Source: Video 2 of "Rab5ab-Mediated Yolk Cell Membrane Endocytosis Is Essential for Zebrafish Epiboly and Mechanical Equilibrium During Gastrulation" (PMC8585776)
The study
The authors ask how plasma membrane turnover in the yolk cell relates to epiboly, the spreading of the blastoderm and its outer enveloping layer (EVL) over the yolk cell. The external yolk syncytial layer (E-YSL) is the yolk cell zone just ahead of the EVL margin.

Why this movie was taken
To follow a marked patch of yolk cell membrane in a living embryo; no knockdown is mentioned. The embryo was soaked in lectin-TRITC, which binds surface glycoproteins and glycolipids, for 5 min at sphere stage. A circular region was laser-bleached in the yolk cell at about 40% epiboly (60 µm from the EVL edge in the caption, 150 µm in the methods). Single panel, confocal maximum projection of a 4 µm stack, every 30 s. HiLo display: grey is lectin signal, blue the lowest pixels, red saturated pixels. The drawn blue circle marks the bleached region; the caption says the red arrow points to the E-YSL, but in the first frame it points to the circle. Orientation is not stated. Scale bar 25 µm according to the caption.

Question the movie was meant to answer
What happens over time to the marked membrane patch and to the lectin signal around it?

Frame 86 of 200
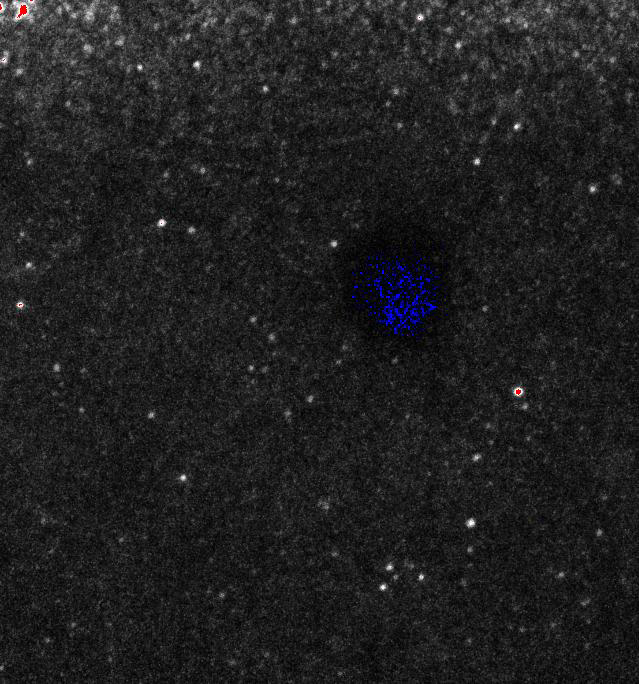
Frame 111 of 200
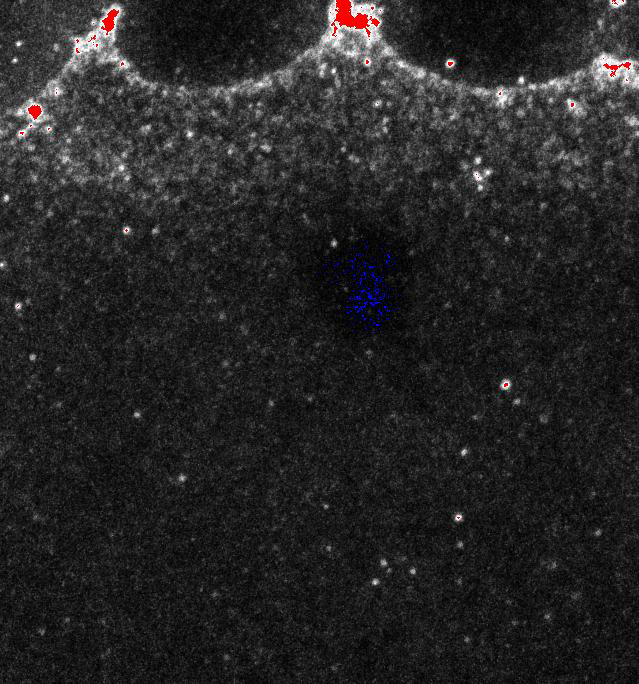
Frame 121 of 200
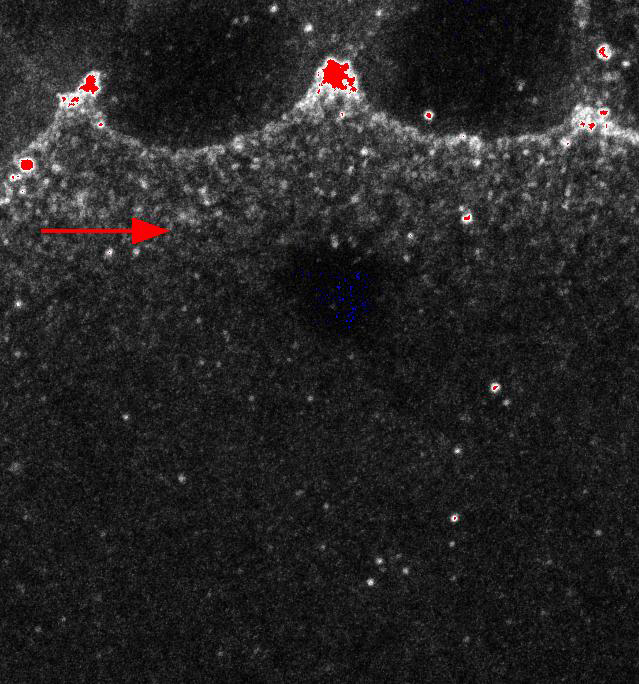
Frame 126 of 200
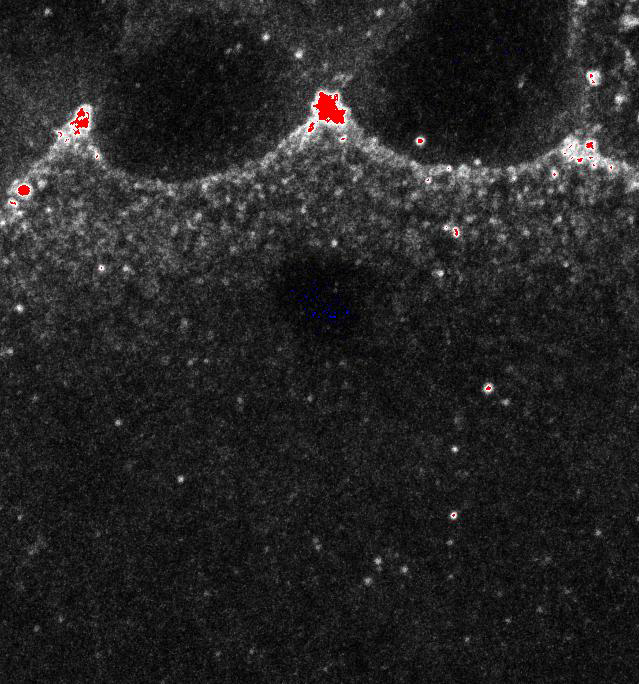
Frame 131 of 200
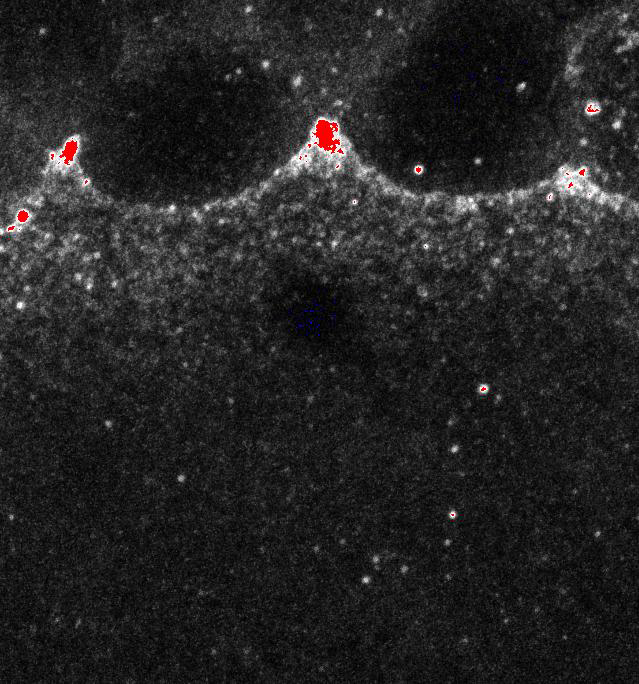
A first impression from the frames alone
A stagnation line sweeps vegetally ahead of the EVL: successive surface points creep animalward, stop, and reverse in order. Seen: the patch turns from animalward creep to vegetal motion at about frame 98, the bright punctum vegetal to it at about frame 111, the next saturated punctum at about frames 145-150, and the distal cluster probably at about 150-160. At each of the three clearest reversals the EVL edge is very roughly 2-2.7 bleach-circle widths away. Two puncta fixed from frame 1 to 200 do not reverse, so stage drift cannot explain it. Inference: yolk membrane converges on a line that keeps a roughly constant lead over the margin and lies outside the bright E-YSL band. The E-YSL's mechanical reach would then extend beyond its visible texture, and the patch's reversal would be a local event in a moving frame, not a change in embryo-wide flow. Animalward cortical flow is known from other work; I do not know of a description of this ordered membrane reversal.

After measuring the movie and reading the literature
Yolk surface marks turn around ahead of cells
In one fish embryo, marks on the yolk surface stop creeping towards the spreading cell sheet and turn round before the sheet arrives, roughly nearest first; the same paper already plots such a reversal for the motor protein myosin, and the cause was not tested here for membrane.

The cause could not be tested for membrane: no cortical marker, no embryo-fixed reference, one embryo. What follows describes motion.

When the blastoderm spreads over the yolk, the membrane ahead of it must disappear. The paper bleached a patch of lectin-marked membrane and called it static until the E-YSL enclosed it. The first reader saw surface points creep towards the cells, stop and reverse in order.

Reversal is real. It shows in three of three kymograph bands and in 96 tracks, where turning frame follows latitude (rho 0.88). The one bleached patch creeps about 35 px animalward, turns at frames 90-96 and is then carried vegetally. Eight puncta that never move exclude stage drift.

The order has limits. Median turning frame rises through the first eight latitude bins (y 0-400), then drops in the next two. Of seven named puncta, five reverse usably; saturated punctum 2 turns late and is lost after about 2 px, and one never clearly reverses. The reader's distal order is therefore not established.

Constant lead fails. The zero-velocity position runs from about 190 to nearly 370 px ahead of the margin, because the far creep is nearly uniform and fades everywhere together. That creep may be slow embryo rotation or true flow. After subtracting it, the +0.5 px/frame contour stays at 170-221 px, but the +0.2 contour widens from 190 to 296 px. A travelling zone of convergence describes this better than a stagnation line.

Does motion start outside the bright band? Outside its half-maximum edge, yes, in four of four bins; against its 10% edge the margin is slim (1.1-1.4 times). The patch shortens axially and loses 27% of its thresholded area by frame 120, its top edge outside half-maximum but within the dim skirt. Band glow over that edge is not excluded. The lectin band is also not necessarily the convoluted E-YSL, about 80 µm wide early.

The pattern is largely expected. In the one myosin control embryo of Movie 6, the reversal line leads the margin by 58-77 px in six of eight bins, outside the myosin band, widening in the last. Fig. 3C draws it as flow 'sinking at the E-YSL', and the Discussion has smooth yolk membrane recruited to the E-YSL. The Camsap2a paper also measures animally directed actin flow.

So membrane probably moves with this cortex, which is inference. What is left as new is the membrane version in one embryo. No other movie could repeat it, and the older key papers were not readable here.

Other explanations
1) Whole-embryo rotation supplies the animalward creep. For: far vy is nearly uniform with latitude and fades together; lateral velocity grows from about 0 to -1.8 px/frame. Against as cause of the front: rigid rotation gives no velocity gradient. As source of the creep 0.45; as cause of the near front under 0.05. It may explain much of the near-simultaneous distal turning.
2) True animalward membrane flow into a sink. For: myosin in Video_6 and Fig. 3C. Against: no measurable far-field convergence, no embryo-fixed reference. 0.45; compatible with the best explanation.
3) Stage drift or focus change: excluded as the main cause by fixed puncta; under 0.03.
4) The reader's strict constant-lead line: came out against; 0.08.
5) Lateral shear or embryo turning as the main cause: lateral motion is real, but the patch shortens axially and not in width; 0.1.
6) Patch shortening is only band glow covering its animal edge: not excluded, since the bottom edge stays near y 348-350 while only the top moves; 0.3.

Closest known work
Nearest, opened: PMC8585776 (the source). Same: convergence ahead of the EVL, for myosin. Different: it calls the membrane static. Left as new: membrane points also creep and turn, in one embryo. PMC12912265 (Camsap2a, opened in part): animally directed yolk actin flow by PIV, misoriented in mutants, macropinocytosis confined to the E-YSL; the passages read have 3-min actin movies and no membrane tracking. PMC12132318: search opening only. Behrndt 2012, Hernandez-Vega 2017, Betchaku and Trinkaus 1978/1986 and Cheng 2004 were not returned by searches and were not read; they could already hold the result.

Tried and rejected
Constant-lead line (against). Stage drift. Zone 'twice the band width': true only against the half-maximum edge, so dropped. Video_1: PIV too noisy, frames 33-44 frozen. Video_3: sparse distal puncta, repeated frames at both ends. Video_7: control yolk zone leaves the field. Single-punctum onset frames relative to the far field were unstable. A check returned nothing and was rerun (37). Video_6 scale bar not recovered, so leads stay in pixels. In Video_6 the first bin is mostly zero motion and unreadable. The rab5ab half (1 embryo) lacks a clear counterflow in 7 of 8 bins but shows weak animalward values, down to -0.36 px/frame, in the bin from frame 41.

